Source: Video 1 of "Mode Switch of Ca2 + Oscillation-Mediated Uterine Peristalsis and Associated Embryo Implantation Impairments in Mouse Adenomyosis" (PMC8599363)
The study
The authors cut living mouse uteri crosswise into 250 µm slices that keep the tissue architecture, including an inner circular ring and outer longitudinal bundles of smooth muscle. They use the slices to study uterine wall movement and calcium signals, in control mice and in a mouse model of adenomyosis.

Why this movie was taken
It is part of the basic description of the slice preparation. It shows one slice, apparently untreated (mouse strain and age not stated), loaded with the calcium dye Cal-520 (fluorescence rises with calcium) and filmed by wide-field microscopy through a 2× or 4× objective in a perfusion chamber at about 33°C. No stimulating drug is mentioned. Single panel of raw fluorescence in false colour, apparently blue for dim to red for bright; no colour or scale bar is visible. The printed clock is in seconds, 0 to 75, over 251 frames (about 0.3 s each); the methods state 1 frame per second for Cal-520, so the rate is unsure.

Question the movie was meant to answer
How do the calcium signal and the size of the slice behave over time, and how, if at all, are they related?

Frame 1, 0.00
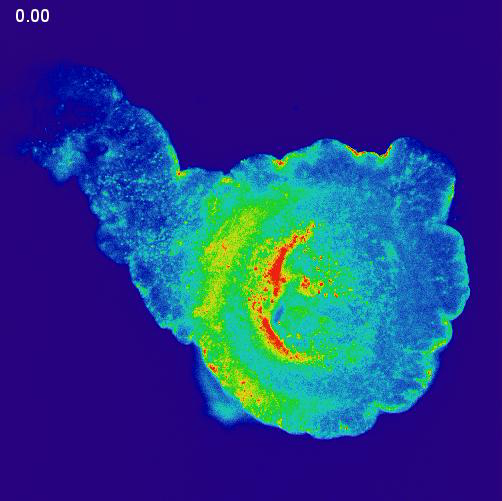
This uterine cross-section keeps the wall's layers in place: an endometrium of epithelium, glands and stroma around the lumen, a ring of circular smooth muscle, and outer longitudinal bundles, which here are probably the scalloped lobes of the rim. The dim flap on one side is probably mesometrium, the ligament that carries vessels to the uterus. From other work, uterine muscle is spontaneously active: cells depolarize, L-type channels admit calcium, gap junctions pass the excitation on, and calcium-calmodulin activates myosin light-chain kinase, so the muscle shortens. Circular fibres in the slice plane should narrow the ring; longitudinal fibres, cut across, should shorten mostly out of plane. With no drug mentioned, the test is whether Cal-520 rises arise spontaneously and whether slice size follows them.

At this moment the slice is broad, with rounded outer lobes, so the muscle may be relaxed, though one frame gives no reference size. Cal-520 is brightest in a crescent and scattered spots near the centre, probably luminal epithelium and gland or stromal cells, and moderately bright in an arc on the flap side that probably includes circular muscle. Because raw fluorescence also depends on dye loading and tissue thickness, this pattern alone cannot show which cells have raised calcium; only changes over time can.

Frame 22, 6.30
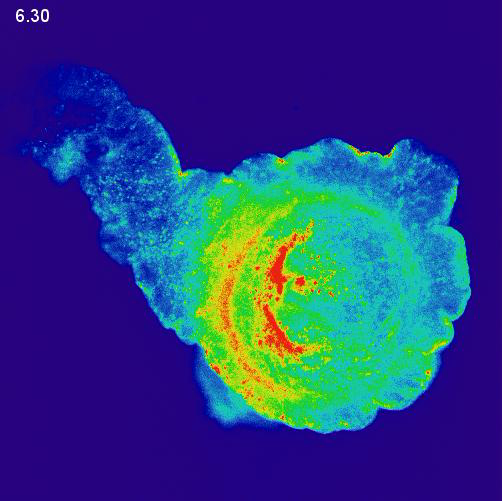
The circular muscle fires spontaneously: after more than 5 s of quiet, Cal-520 rises at clock 5.70 along the inner fibres of the mesometrial arc, mostly its middle and lower part. By 6.00 the signal closes into a full ring, and by 6.30 it has moved outward into the longitudinal lobe opposite the mesometrium. Excitation therefore appears to start on the mesometrial side, although a source outside the slice plane could look the same. The mesometrium stays unchanged, which argues against a lighting change. A trip round the ring in about 0.3 s (about 1 s if the clock is wrong) fits action potentials passing through gap junctions and opening L-type channels, rather than slow calcium diffusion. The upper lobes are still quiet.

Shortening has just begun. The small dark gap beside the bright crescent, perhaps lumen, narrows from 5.70 and has closed by 6.30, and the lower rim is drawing in. The whole outline (without the ligament) has lost only about 0.7% of its area, first measurably at 6.00, so tissue compression alone cannot explain the ring. Calcium leads the outline by only one frame or so, and the inner movement by no clear interval.

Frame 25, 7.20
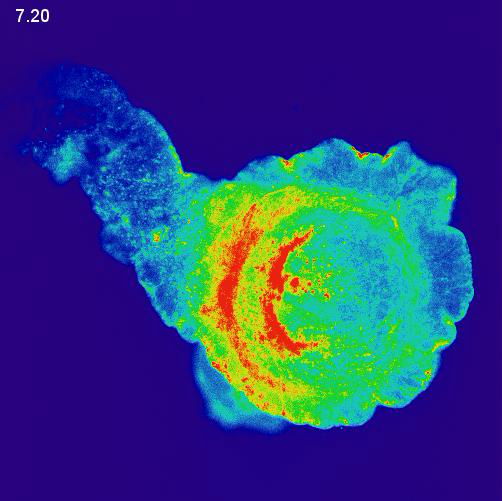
The circular muscle's calcium is still climbing as the slice begins to contract. Cal-520 rises steadily in the mesometrial arc, and the fibres curving away from it brighten until the ring's upper half is prominent. The far side gains less, so excitation reached most of the ring quickly but unequally. The continuing rise probably reflects calcium entry, perhaps through repeated action potentials, outpacing pumping.

Shape change lags: the lower wall and the rim near the mesometrium draw in slightly, and clefts between the upper lobes sharpen, as expected if the shortening ring crowds the bundles outside it. The opposite edge shifts slightly outward, so contraction is still small and uneven.

Longitudinal lobes behave differently: upper ones brighten briefly then partly fade, while the lobe opposite the mesometrium dims as the ring rises. Their calcium transients are probably shorter and separately timed. The central crescent's fuller, more continuous signal could be compaction or scattered muscle light rather than endometrial calcium.

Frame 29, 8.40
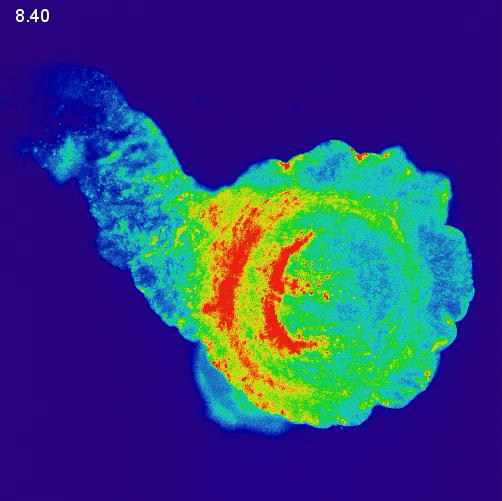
Excitation now leaves the uterine wall and spreads into the mesometrium, which probably contains smooth muscle electrically coupled to the wall. A small patch near one edge of the ligament brightens first, about clock 7.20; the base and near half follow by 7.80, and strands about halfway out by 8.10-8.40, while the distal end stays dim. The signal resolves into separate strands rather than a smooth halo, so scattered ring light or a lighting change fits poorly. Smooth-muscle bundles are the likely responders, though vessel muscle could contribute. The spread takes about 1 s by the clock, so it is a visible and patchy wave, unlike the faster ring, perhaps because sparser bundles conduct more slowly or because its path runs partly outside the slice plane.

The circular muscle's calcium stays high, and its bright mesometrial band widens. Contraction advances: the slice has lost about 4% of its resting area. The notch where ligament meets wall deepens, the upper lobes draw inward and the lower rim moves in by almost a tenth of its distance from the centre. The edge opposite the mesometrium is pushed slightly outward instead, so the slice changes shape as well as size. Some upper lobes brighten again, so longitudinal muscle may be firing anew, though crowding could also raise their signal.

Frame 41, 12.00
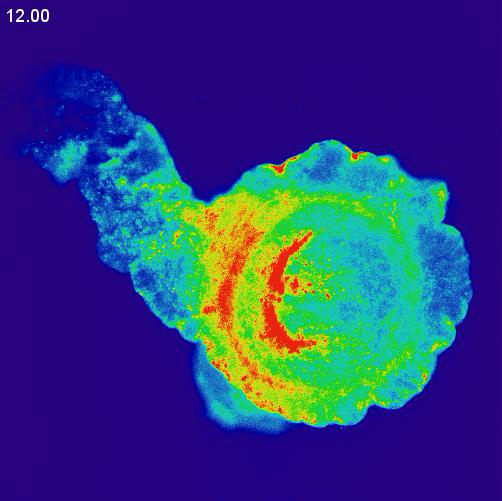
The circular muscle holds a high-calcium plateau until about clock 11.40, then its calcium begins to fall. The mesometrial arc dips near 10.20 and recovers by 11.40, perhaps because a burst of action potentials sustains the plateau, though the sampling cannot resolve single spikes. In other work, uterine action potentials of mouse and rat last a few seconds and carry repeated spikes on top (PMC13134432). By 12.00 the arc is narrower and its upper fibres have dimmed sharply, probably as firing pauses and pumps and exchangers clear calcium. Several upper and far-side lobes dim too.

Shortening has advanced and not reversed: the slice has shrunk from about 96% to 93.6% of its resting area, the notch at the ligament's base is deeper and the lower rim is drawn further in. The area stops falling at about 11.70 as calcium drops. The ligament's base and nearer strands stay bright until about 11.70, while strands farther out have been dimming, so its signal need not follow the ring's.

The central crescent's bright region, which more than doubled during the plateau, shrinks by about a tenth as the arc dims. Scattered muscle light or compression therefore adds to it, on top of the dye-rich endometrial signal already present at rest.

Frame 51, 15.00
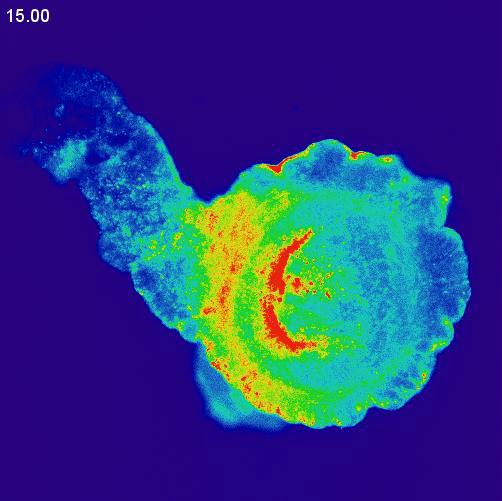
The circular muscle fires again before its calcium has fully fallen. Cal-520 rebounds at clock 12.30 in the mesometrial arc and upper fibres, while the far and lower ring are still dimming; it reaches the upper lobes by 12.60, the far side and lower ring by 12.90, and the lobes outside them by 13.20. This order suggests excitation travelling around the ring from the mesometrial side over the top, probably as another burst of action potentials through gap junctions. It takes about twice as long as in the first burst, perhaps because the muscle ahead is still partly refractory. After about 13.80 calcium declines, and by 15.00 the far ring has nearly vanished while the mesometrial arc stays moderately raised; firing has probably paused while pumps and exchangers clear calcium.

This burst also enters the mesometrium. The ligament dims until about 13.50, then its base and a thin oblique strand beyond it brighten from 13.80, peak near 14.40 and fade by 15.00, while the arc is already falling. Delayed conduction along a muscle bundle fits this better than scattered arc light. The outer half shows little, so this wave probably travels less far than the first.

The wall tightens a little more, to about 92.7% of its resting area at 14.10. It starts to relax within 0.5 s or so of the calcium peak, but slowly: by 15.00 only about 1% has been regained.

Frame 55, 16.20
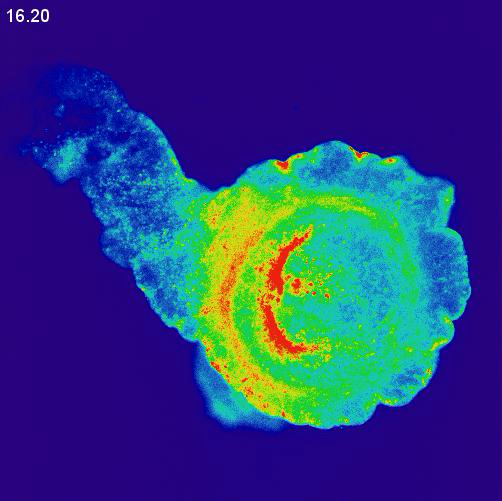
The circular muscle fires a third time after its plateau, while the wall is relaxing. Cal-520 in the mesometrial arc keeps falling until about clock 15.90, but a thin band appears in the upper ring at 15.60-15.90 and extends down the far side. By 16.20 the band has closed into a full ring, including the inner edge of the mesometrial arc and the lower wall. Because the upper ring rises before the arc recovers, this burst probably starts at a different site from the last, though one or two samples, and the possibility of a source outside the slice plane, leave that open.

The sharp band suggests that inner circular fibres respond first. The outer part of the mesometrial arc and the ligament strands are still fading, so they have not yet been recruited and are still clearing calcium.

Meanwhile the wall keeps relaxing: the notch at the ligament's base becomes shallower, the lower rim moves outward and the slice regains about 94.5% of its resting area. This relaxation follows the earlier calcium fall, so calcium and size are briefly out of step: the new burst is under way but no shortening is visible yet.

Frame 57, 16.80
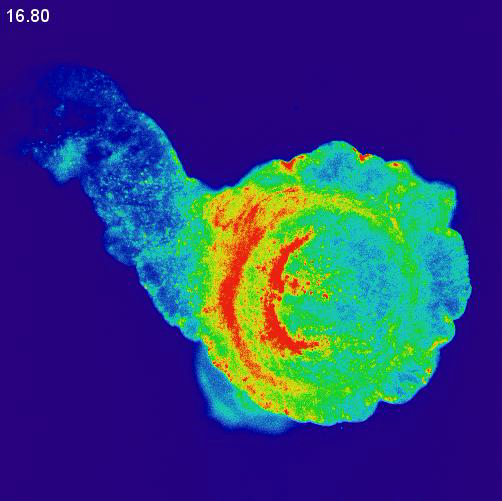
The third burst now fills the circular muscle on the mesometrial side and spreads outward into the longitudinal layer. Cal-520, already raised around the inner ring, climbs steeply in the mesometrial arc by clock 16.50. By 16.80 it is strong along most of the arc, including the outer fibres near the ligament's base. The order within this burst, upper ring before arc, reverses that of the previous one and supports a shifting start site rather than one fixed pacemaker. In other work, uterine action potentials likewise start from many sites (PMC13134432).

The upper and far-side lobes also brighten from 16.50, and fine oblique strands light up between ring and rim. These are probably muscle bridges carrying current between the two layers; mesh-like muscle joining the layers is known from mouse uterus (PMC7237439). Scattered ring light may add to the lobes' signal. The ligament's middle and distal parts show no new rise.

Renewed shortening halts the relaxation: the lower rim and ligament base move inward, and the slice area, which peaked at 16.20, falls from 16.50, about 0.3 s after the ring closed.

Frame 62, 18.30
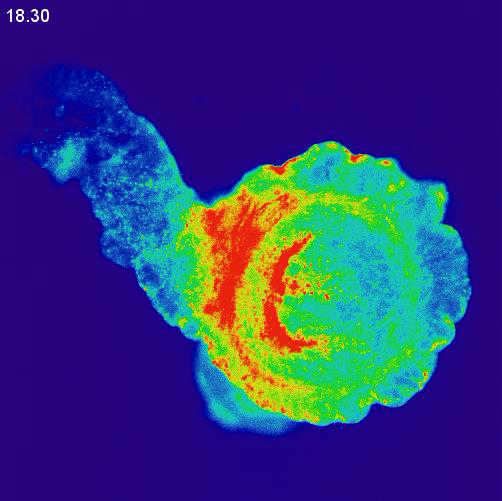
The third burst now divides the circular muscle: the mesometrial side keeps accumulating calcium while the far ring starts to recover. Cal-520 rises steadily through the outer fibres of the mesometrial arc, filling the fan toward the ligament's base, and by clock 18.00-18.30 the first strands at that base brighten too. Meanwhile the upper far-side band and the far ring fade after about 18.00. Mesometrial fibres are probably still firing, or admit more calcium per spike, while far fibres have paused and are clearing theirs.

Contraction is renewed. The slice shrinks again to about 92.6% of its resting area at 18.30, as small as in the previous burst. The ligament-base notch deepens, the upper lobes move inward and the lower rim returns to almost a tenth inside its resting distance from the centre. Shortening began about 0.3 s after the inner ring closed and continues for about 2 s, so calcium again leads size, but only slightly at onset. The edge opposite the mesometrium barely moves. Crowding may add to the brightness near the notch, but fading elsewhere rules out a uniform lighting change. The ligament's middle remains quiet, so any new invasion is still confined to its base.

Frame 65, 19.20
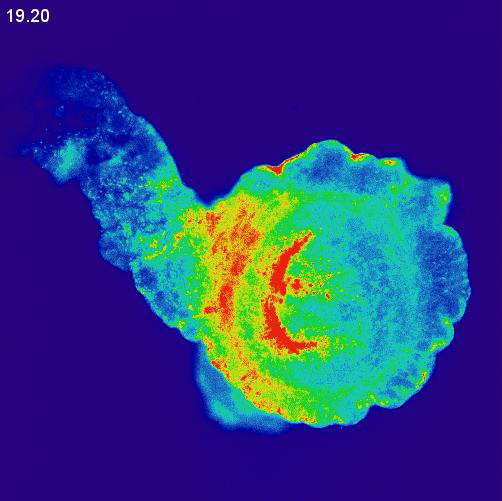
The third burst now passes into the mesometrium as the circular muscle that carried it begins to recover. Cal-520 holds in the mesometrial arc until about clock 18.60, then falls quickly through 19.20. The upper and far ring sink almost into the background, and the upper lobes dim too. Firing has probably stopped across most of the wall, leaving pumps and exchangers to clear calcium.

In the ligament, the oblique strand beyond the base lights up from 18.30-18.60, and by 19.20 signal reaches the near part of its middle and a second group of strands by its upper edge. Because they brighten as the arc fades, scattered arc light cannot explain them; delayed conduction along muscle bundles can. The oblique strand is the one that carried the second burst, so it is probably a regular route out of the wall, and this time more bundles join it.

Relaxation has begun but is slow and uneven. The slice starts to widen at 18.60, as arc calcium begins to fall, yet has regained only about 0.5% of its resting area by 19.20. The lower rim and far upper lobes edge outward, while the notch at the ligament's base holds its full depth. Size therefore turns almost with calcium but recovers much more slowly.

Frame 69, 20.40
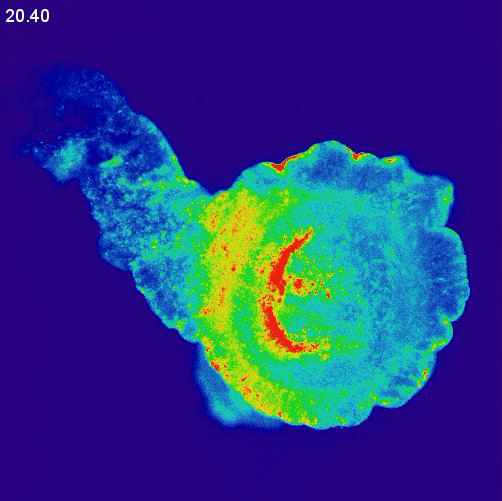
The third burst is now ending in the wall while its last excitation travels outward along the mesometrium. Cal-520 in the mesometrial arc drops fastest until about clock 19.80, then more slowly, staying moderately raised at 20.40. Such slowing is expected as pumps and exchangers work on a shrinking calcium load, though dye unbinding could also slow the tail.

In the ligament, the oblique strands near the base fade, while strands along its upper edge stay bright through 20.10 and a small patch farther out, near its middle, brightens by 20.40. This base-to-distal order supports a conducted wave with recovery behind it, probably in separate muscle bundles; tissue sliding could add to the edge signal.

The wall continues to relax and has regained about 94% of its resting area. Relaxation spreads unevenly: the lower rim was already moving outward, whereas the ligament-base notch becomes shallower only from about 20.10, over 1 s after arc calcium began to fall. Fibres there were the last to be recruited and so are probably the last to let go. The rim opposite the mesometrium hardly moves.

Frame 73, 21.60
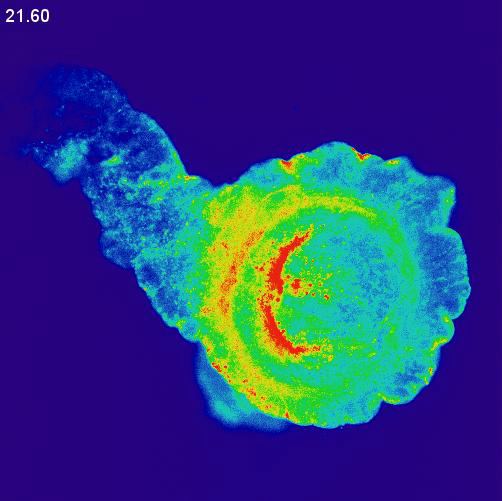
The circular muscle starts a fourth burst while the wall is still relaxing from the third. Cal-520 rises first as a faint band in the upper ring at clock 21.00 and strengthens at 21.30. By 21.60 it runs down the far side and along the inner edge of the mesometrial arc into the lower ring. This repeats the third burst's order, about 5 s later, so the upper ring is probably a recurrent start site, though a source outside the slice plane could look the same.

The inner fibres lead again: the arc's inner edge sharpens while its outer fan keeps fading, and the ligament shows no new wave. By 21.60 a strand joins the upper ring to a rim cleft and the nearby lobes brighten, consistent with excitation crossing a muscle bridge into longitudinal bundles.

The ligament-base notch keeps getting shallower and the upper lobes move outward, so crowding cannot explain the new signal. Calcium again leads; the wall has not yet begun to shorten.

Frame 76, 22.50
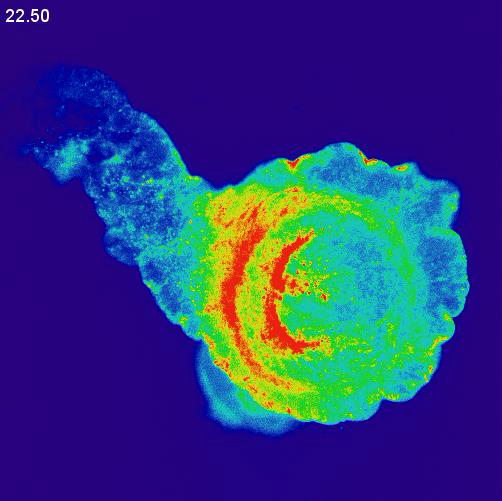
The fourth burst now builds most strongly in the mesometrial circular muscle, and the wall shortens again. Cal-520 climbs steeply along the arc from clock 21.60 to 22.20, first in a narrow inner band and then more widely into the outer fan, and is still rising more slowly at 22.50. Meanwhile the far ring has passed its peak and the upper ring and nearby lobes flicker without rising further. As in the third burst, mesometrial fibres probably keep firing or admit more calcium per spike, while the initiating fibres already slacken. The mesometrium shows no new wave yet.

Shortening starts about 0.3 s after the ring closed. The lower rim turns inward between 21.60 and 21.90, the slice area peaks at 21.60 and then falls, to about 93.5% of its resting value at 22.50, and the ligament-base notch deepens again from 22.20. Over the same frames the two halves of the central crescent draw together and its lower limb thickens. The surrounding ring is probably compressing the endometrium, though scattered arc light could add brightness. The lower rim moves before the notch, so contraction is staggered around the wall, and again follows calcium.

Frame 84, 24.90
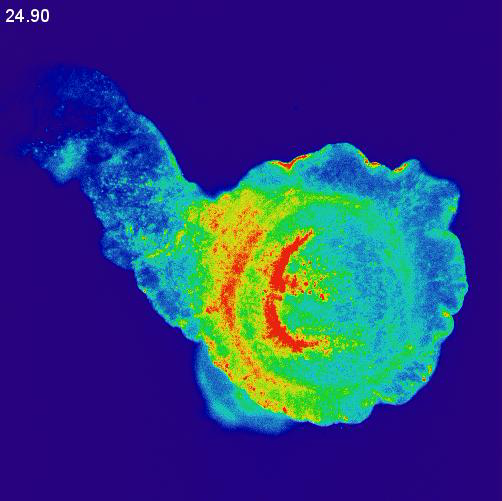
The fourth burst spreads outward through the mesometrial circular muscle, then passes into the ligament as the wall's calcium collapses. Cal-520 keeps rising in the outer fan, whose corner by the ligament's base lights up last, around clock 23.70-24.00. The arc then falls sharply by 24.60, while the upper ring and lobes fade too, probably as firing stops and calcium clearance dominates.

The thin oblique strand beyond the base brightens from 24.00, peaks about 24.60 and persists at 24.90 while the arc dims. As in the second and third bursts, entry follows outer-fan recruitment, which may be needed to supply enough current to excite the ligament. The strand is narrow and recurs in the same place, suggesting a discrete muscle bundle, though a vessel's muscle could look similar.

The slice is smallest, about 92.6% of its resting area, from 23.70 to 24.60, and widens only just by 24.90. The ligament-base notch deepens through the interval and is still at its deepest as calcium falls, while the upper lobes shift back toward it. Shortening thus outlasts the calcium peak by about half a second to a second, longest beside the ligament.

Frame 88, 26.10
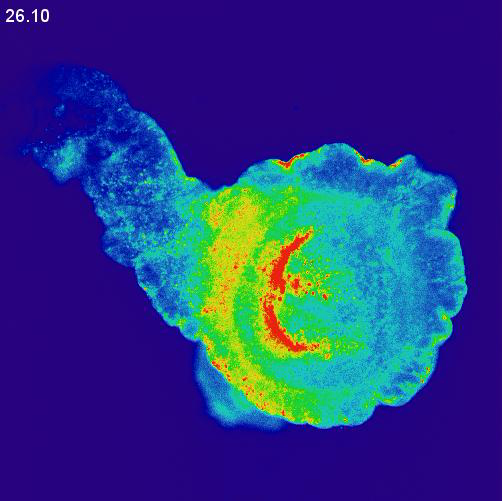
The fourth burst is now clearing from the circular muscle, and the wall is starting to relax. Cal-520 in the mesometrial arc falls fastest until about clock 25.50, then more slowly. The upper ring loses its sharp band and the far ring blends into the background, but the arc stays moderately raised. Its fibres fired longest and so probably have the most calcium left to pump out. No fifth burst is visible yet.

The oblique ligament strand fades by about 25.50 without clearly spreading into the middle of the mesometrium. A small spot at the ligament's upper edge brightens late, perhaps a remnant of the wave, though tissue sliding could also explain it. This invasion was probably shorter-ranged than the third burst's.

The ligament-base notch becomes shallower and the lower rim eases outward, again after the arc's calcium began to fall. Inside, the crescent's lower limb thins and its halves separate slightly, which fits endometrium being released from compression, though less scattered muscle light could contribute.

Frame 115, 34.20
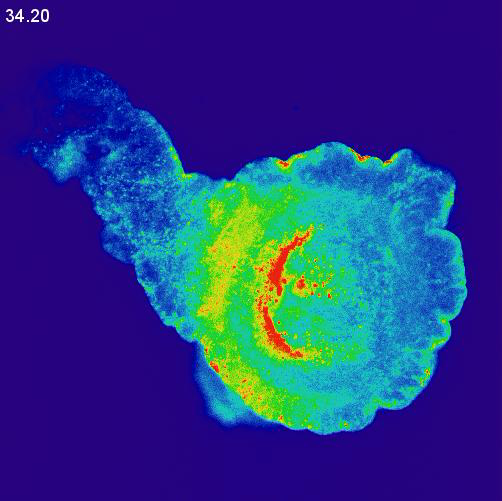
The circular muscle now rests: the bursts stop after the fourth, and the wall is slowly relaxing. The third and fourth bursts began about 5 s apart, yet no new ring signal or ligament wave is visible over these 8 s. The muscle may have repolarized under potassium currents, leaving its start sites below threshold, though membrane voltage is not measured.

Cal-520 in the mesometrial arc keeps sinking and its outer fan narrows, as expected if pumps and exchangers clear the remaining calcium. Part of the persistent arc signal is probably baseline dye or tissue thickness, since the arc was already moderately bright at rest, and the tissue spreading out again would also thin it.

Relaxation is far slower than the fall in calcium. The burst signal mostly collapsed within about 3 s, but the slice has regained only about 95% of its resting area by clock 30 and 96% by 34.20, just under half of what it lost. The ligament-base notch becomes shallower, the lower rim moves outward, the crescent's lower limb thins and the central spots separate from the crescent, so the endometrium is decompressing too. Slow crossbridge detachment or passive recoil against stiff tissue could set this pace. The crescent stays bright throughout, supporting a dye-rich endometrial source.

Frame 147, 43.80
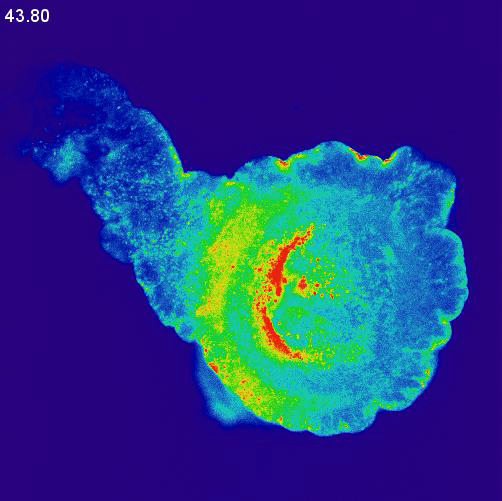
The circular and longitudinal muscle stay at rest, now more than 17 s after the fourth burst began to clear, but a tiny group of cells at the base of the mesometrium fires alone. A short oblique spot near the ligament's upper edge, just outside the ring's outer fan, brightens abruptly at clock 39.00, holds for about 3.5 s and fades by 43.80. The onset within one frame and the plateau suggest an excitable cell or small muscle bundle, though a vessel or interstitial cell could look the same. The signal recruits neither neighbouring strands nor the ring, and no contraction follows, so these cells probably supply too little current to excite resting muscle.

Elsewhere no ring signal, lobe flash or ligament wave is visible. The four bursts therefore look like one clustered episode, followed by a pause much longer than the roughly 5 s between the third and fourth. Voltage-gated potassium channels restrain spontaneous activity in non-pregnant mouse uterus (PMC2186335) and may hold the membrane below threshold here.

The wall is still relaxing, from about 96% to 97.2% of its resting area, while Cal-520 in the mesometrial arc sinks slightly. Passive recoil and the last crossbridges detaching could explain it; the small calcium fall may itself be partly the tissue spreading out. No new shortening occurs while the muscle is not firing.

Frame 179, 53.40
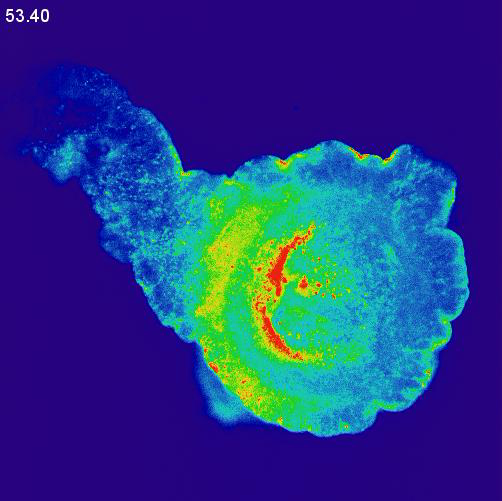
The uterine muscle stays at rest through this interval, so the pause after the fourth burst has now lasted more than 27 s by the clock, against about 5 s between the third and fourth bursts. The ring, longitudinal lobes and mesometrium show no Cal-520 rise beyond frame-to-frame flicker, and no start site, including the upper ring, shows a local flash that fails to spread. The small group of cells at the ligament's base is quiet too. The membrane is probably still held below threshold, and any slow drift back toward it would not show in a calcium signal.

The mesometrial arc has almost stopped fading, so calcium clearance is probably near complete and the remaining signal mostly baseline; mild photobleaching or thinning of the relaxing tissue could account for the last decline. The wall meanwhile continues to recover, from about 97.2% to 97.9% of its resting area. Size is therefore still drifting after calcium has nearly settled, which points to slow mechanical recoil or residual crossbridges rather than ongoing calcium changes.

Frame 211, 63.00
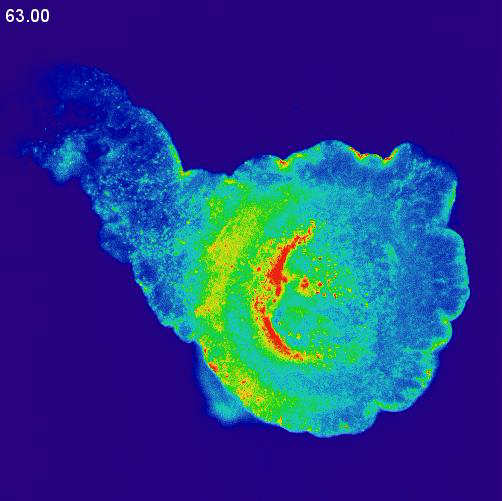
The uterine muscle stays at rest. No Cal-520 rise above flicker appears in the ring, longitudinal lobes or mesometrium. Firing in the wall ended around clock 24.60, so the silence has lasted about 38 s, roughly twice the length of the whole four-burst episode, whichever frame rate is right. A pause this long probably reflects the slow cycle that groups bursts into episodes, with potassium currents or slow pacemaker recovery keeping the membrane below threshold, rather than the brief refractoriness between bursts.

The mesometrial arc and far wall look very slightly dimmer; bleaching, a last trace of calcium clearance or the tissue spreading out could each explain it. The slice still creeps outward, to about 98.6% of its resting area, as passive recoil nears its end. The small dark gap beside the crescent, perhaps lumen, which had closed during contraction, is faintly reappearing, so the endometrium is among the last parts to recover its resting shape. The crescent and gland-like spots persist, consistent with resting endometrial dye signal.

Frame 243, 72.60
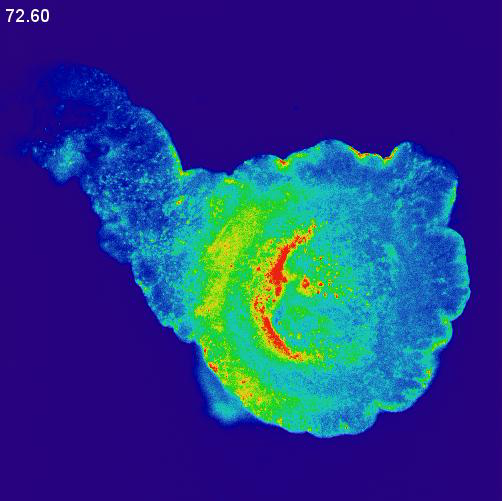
The uterine muscle as a whole stays at rest, but the tiny group of cells at the base of the mesometrium raises its calcium a second time. The same short oblique Cal-520 spot that fired alone at clock 39-43 returns at 70.20, within a frame or two, and is still bright at 72.60. Recurrence after about 31 s, with a similar shape and plateau, makes flicker or debris unlikely and suggests cells with their own slow rhythm. They may be one muscle cell or a small bundle, but a vessel or interstitial cell could look the same.

The signal again does not spread: the nearby strands, ring and longitudinal lobes stay quiet, and the notch beside it does not deepen. If the cells are muscle, they probably supply too little current to excite their resting neighbours, so nothing yet marks them as a pacemaker for the wall.

The ring's silence now lasts about 48 s. The slice eases out to about 99% of its resting area, and the small dark gap beside the crescent opens further, so the wall and endometrium are almost back to their resting shape.

